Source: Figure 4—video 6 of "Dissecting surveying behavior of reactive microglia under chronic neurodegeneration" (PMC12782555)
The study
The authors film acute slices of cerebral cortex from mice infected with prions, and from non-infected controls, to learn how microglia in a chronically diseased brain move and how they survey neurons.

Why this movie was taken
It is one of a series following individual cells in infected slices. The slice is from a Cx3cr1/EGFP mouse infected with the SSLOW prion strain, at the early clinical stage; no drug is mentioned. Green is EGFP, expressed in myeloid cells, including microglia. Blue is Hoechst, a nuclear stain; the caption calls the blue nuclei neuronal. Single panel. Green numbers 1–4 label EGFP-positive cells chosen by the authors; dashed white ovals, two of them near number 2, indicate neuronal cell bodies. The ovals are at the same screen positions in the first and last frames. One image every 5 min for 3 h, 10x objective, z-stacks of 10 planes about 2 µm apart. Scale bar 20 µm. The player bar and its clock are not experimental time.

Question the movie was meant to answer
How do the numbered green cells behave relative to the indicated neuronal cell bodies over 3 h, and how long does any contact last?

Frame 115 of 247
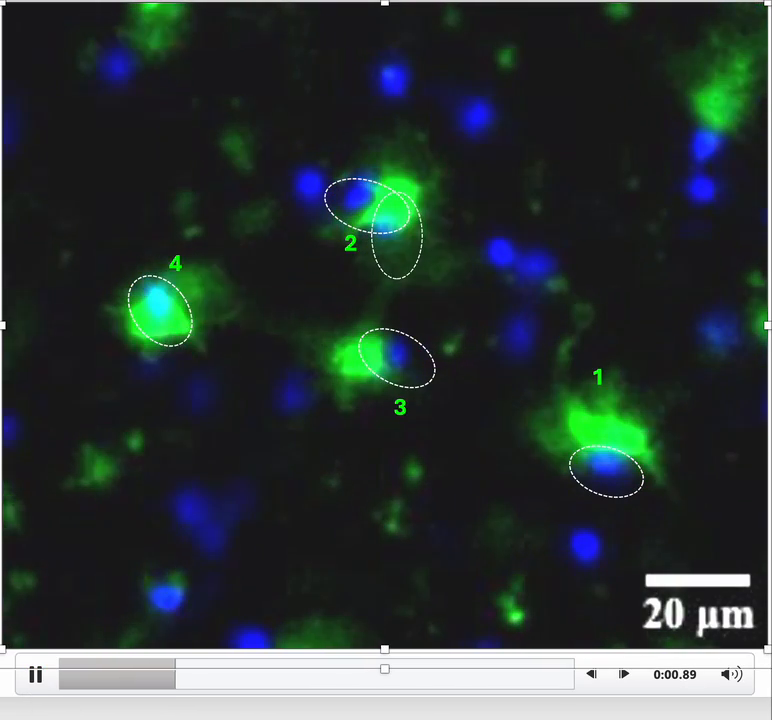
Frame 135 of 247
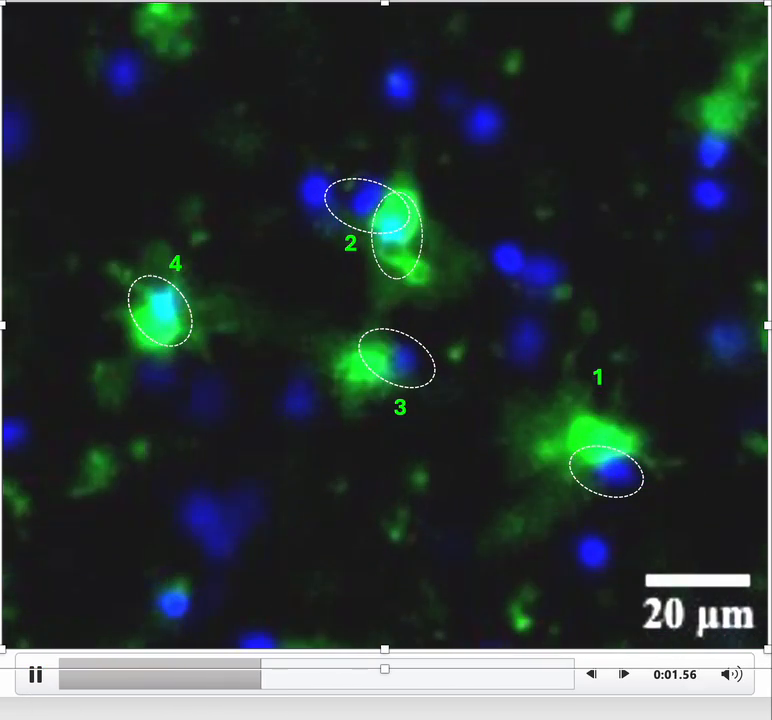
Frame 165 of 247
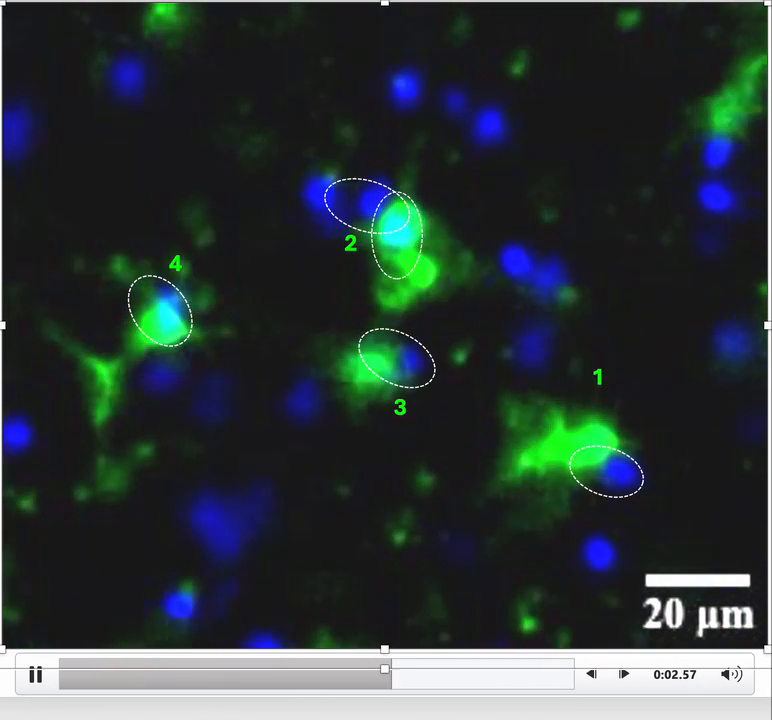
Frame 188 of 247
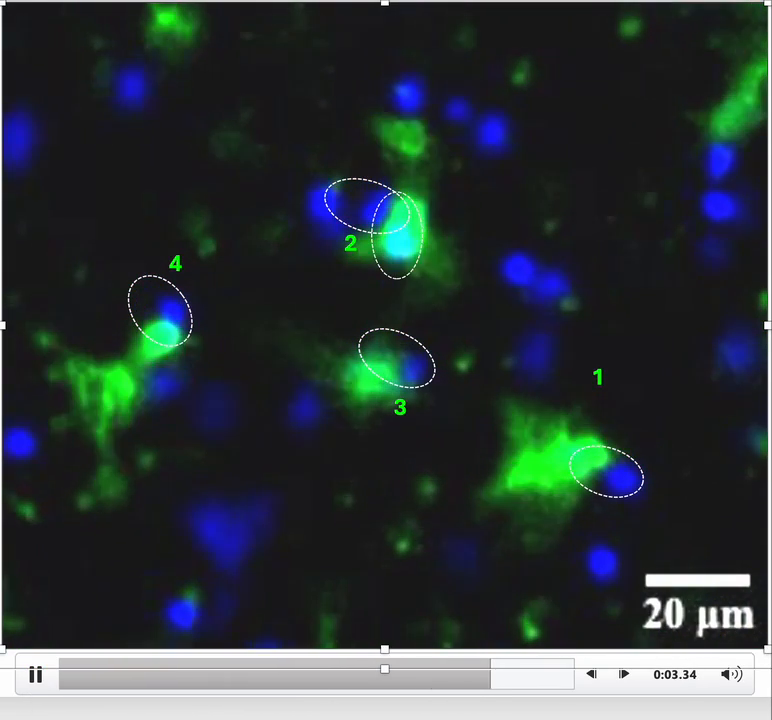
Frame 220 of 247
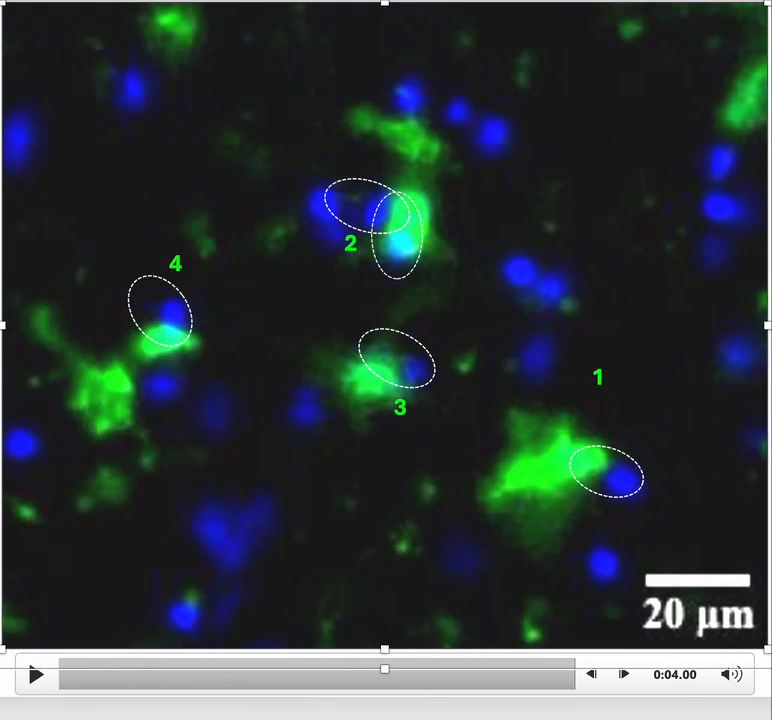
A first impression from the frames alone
Cell 1 moves its body around the neuron but keeps a lobe attached. Seen: a thin veil spreads from one side of cell 1. A bright spot appears at its far edge by frame 143, thick bridges join it to the body by frames 149-156, and the main EGFP mass then occupies the former veil. By frame 183 most of the cell lies to one side, while a narrower lobe still reaches the neuronal nucleus. A paler, possibly Hoechst-positive patch lies in the retained lobe late on, so the nucleus may trail in the rear. Inference: this could be a mode of movement between resident surveillance and migration, in which the cell crawls while tethered to one neuron. Strong rear adhesion, or a failure to let go, would explain it. Protrusion, filling and body advance are familiar crawling steps; the persistent neuronal tether is the unusual part.

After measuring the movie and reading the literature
Microglial cell slides sideways, slowly letting go
In a slice of prion-infected mouse brain, one immune cell spread a thin sheet to one side and moved its bulk about 16 µm into it over three hours while its broad contact with a neuron shrank to a small edge; of seven such cells measured in three movies, one other did the full sequence and then let go.

What cannot be tested comes first. There is no neuronal membrane label, no adhesion measurement and no true 3D here, so neither contact at the membrane nor a tether can be shown.

The movement of cell 1 is real. The neuron seems to slide through its drawn oval, but that is slice drift: against a second nucleus it moves less than half a micrometre. In the same frame the EGFP mass moves about 16 µm. A faint sheet spreads first, a bright spot appears at its edge at 80 min, bridges form, and by 105 min the sheet is filled. Bulk leaves one side as it fills the other while the neuronal nucleus stays sharp, so refocusing alone is a poor explanation.

"Tether" is the weak word. Strong EGFP round the nucleus falls from 207° to 44°, and the bright edge goes from overlapping the nucleus by 2.5 µm to lying 1.3 µm outside it. This resembles gradual release. Against that, a dim rim does not shrink, and the cell has not left by 3 h.

The suspicion of a trailing nucleus is partly upheld. A pale blue patch in the lobe is about twice as blue as EGFP elsewhere in the cell, exceeds the neuron's halo, and travels with the cell, about 5 µm behind the mass. I infer a microglial nucleus. If so, the lobe is the trailing soma and not a special attachment.

Does it recur? In Fig. 4-video 1, cell 2 begins wrapped round neuron 6, moves its mass 17 µm from it, loses contact arc from 360° to 0° and ends 4 µm clear. A blue patch appears at 105 min and trails the mass by 1 to 6 µm to the end. What appears to be this sequence is printed as Fig. 5b. But five other cells do not show the full sequence: one is partial and four are negative, including all three neighbours in this movie. The count is 2 of 7, and the second was chosen by resemblance. A shrinking contact arc by itself is not diagnostic, since stationary cell 3 shows it too. Controls were compared only roughly.

The paper cites this movie for prolonged contact and slow transitions between somas; its mobility and shape figures pool cells and do not dissect the steps. Cell 1 is therefore a further example of behaviour the paper already shows, caught before any detachment. What remains new is a small measurement in two cells. Cause and mechanism are untested; faster, longer 3D filming with a microglial nuclear reporter and a neuronal membrane label would test it.

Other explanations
1. A specific adhesive tether, with failure to let go. For: the lobe is still adjacent at 180 min and a dim rim remains. Against: strong contact shrinks; the lobe is probably the trailing soma; the comparison cell lets go. No adhesion, force or inhibitor data exist. About 0.12.
2. Focus change brings an out-of-focus sheet into view. For: Hoechst-positive pixels rise 10,622 to 28,601; focus followed green; the early veil may be partly this. Against: the neuronal nucleus keeps radius 17-21 px while the saturated body leaves the right and fills the left; blue also rises by eye in the control, as slow dye uptake would give. True 3D cannot be tested from this projection. About 0.08.
3. A second cell supplies the left mass. For: the spot at 80 min is isolated. Against: it lies in a continuous veil, and the far mass shows no second blue patch (28-36). About 0.05. Drift is excluded.
4. The blue patch is bleed, halo or video blur, or another nucleus below. Bleed and halo are disfavoured; another nucleus is not excluded.

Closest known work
PMC12782555 (source, opened): nearest. Same behaviour class and a printed near-identical example, Fig. 5b. What is left as new is only the measured order in two cells: cytoplasm ahead, blue-patch rear behind, contact arc shrinking. PMC11601909 (opened, passages): partial envelopment of viable neurons in prion disease; no such movement in the passages read. PMC13365027 (opened, passages): mobile microglia in aged slices, without increased envelopment. PMC3398896 (opened, passages): time-lapse microglial migration to injured neurons; no persistent one-neuron tether in the passages read. Seen in search only: PMC12157537 (preprint of the source) and PMC11802916 (fly macrophages, lamellar front and cortical rear).

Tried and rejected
A check: patch measure contaminated by the white scale bar; redone in a check. Field-wide cross-correlation gave less drift (8.7,33.2 px) than single nuclei (20-22,45 px), so a static nucleus was used. Fig. 5-video 2 failed in a check and was redone backwards in time in a check, with a scale of 172 px per 20 µm estimated by eye.
Results against a general pattern: main cell 3, mass x only -6.7 to -7.9 µm, mass and patch coincide; main cell 2, mass moves down then back (y 0.3, 8.2, 2.5 µm); main cell 4, mass stays within about 5 µm of its neuron (linked bright part only; area 87 to 40 µm2); Fig. 5-video 2 cell 1, mass x 8.4 to 7.3 µm. Partial: Fig. 5-video 2 cell 2 moves from (3.1,-4.8) at 30 min to (-5.1,-7.6) µm, arc 124° to 76°, patch (-2.7,-7.2), but it keeps contact and its nucleus was not found at t0. Arc decline alone is not specific: cell 3 also falls, 190° to 74°, without moving.
In Fig. 4-video 1 cell 2 no patch could be separated before 105 min, so nuclear order there is known only for the later part. Control soma displacement (27 peaks, median about 2.9 µm, maximum 9.5 µm) used nearest-peak linking and a different measure; rough only. The comparison cell was chosen because it looked similar.

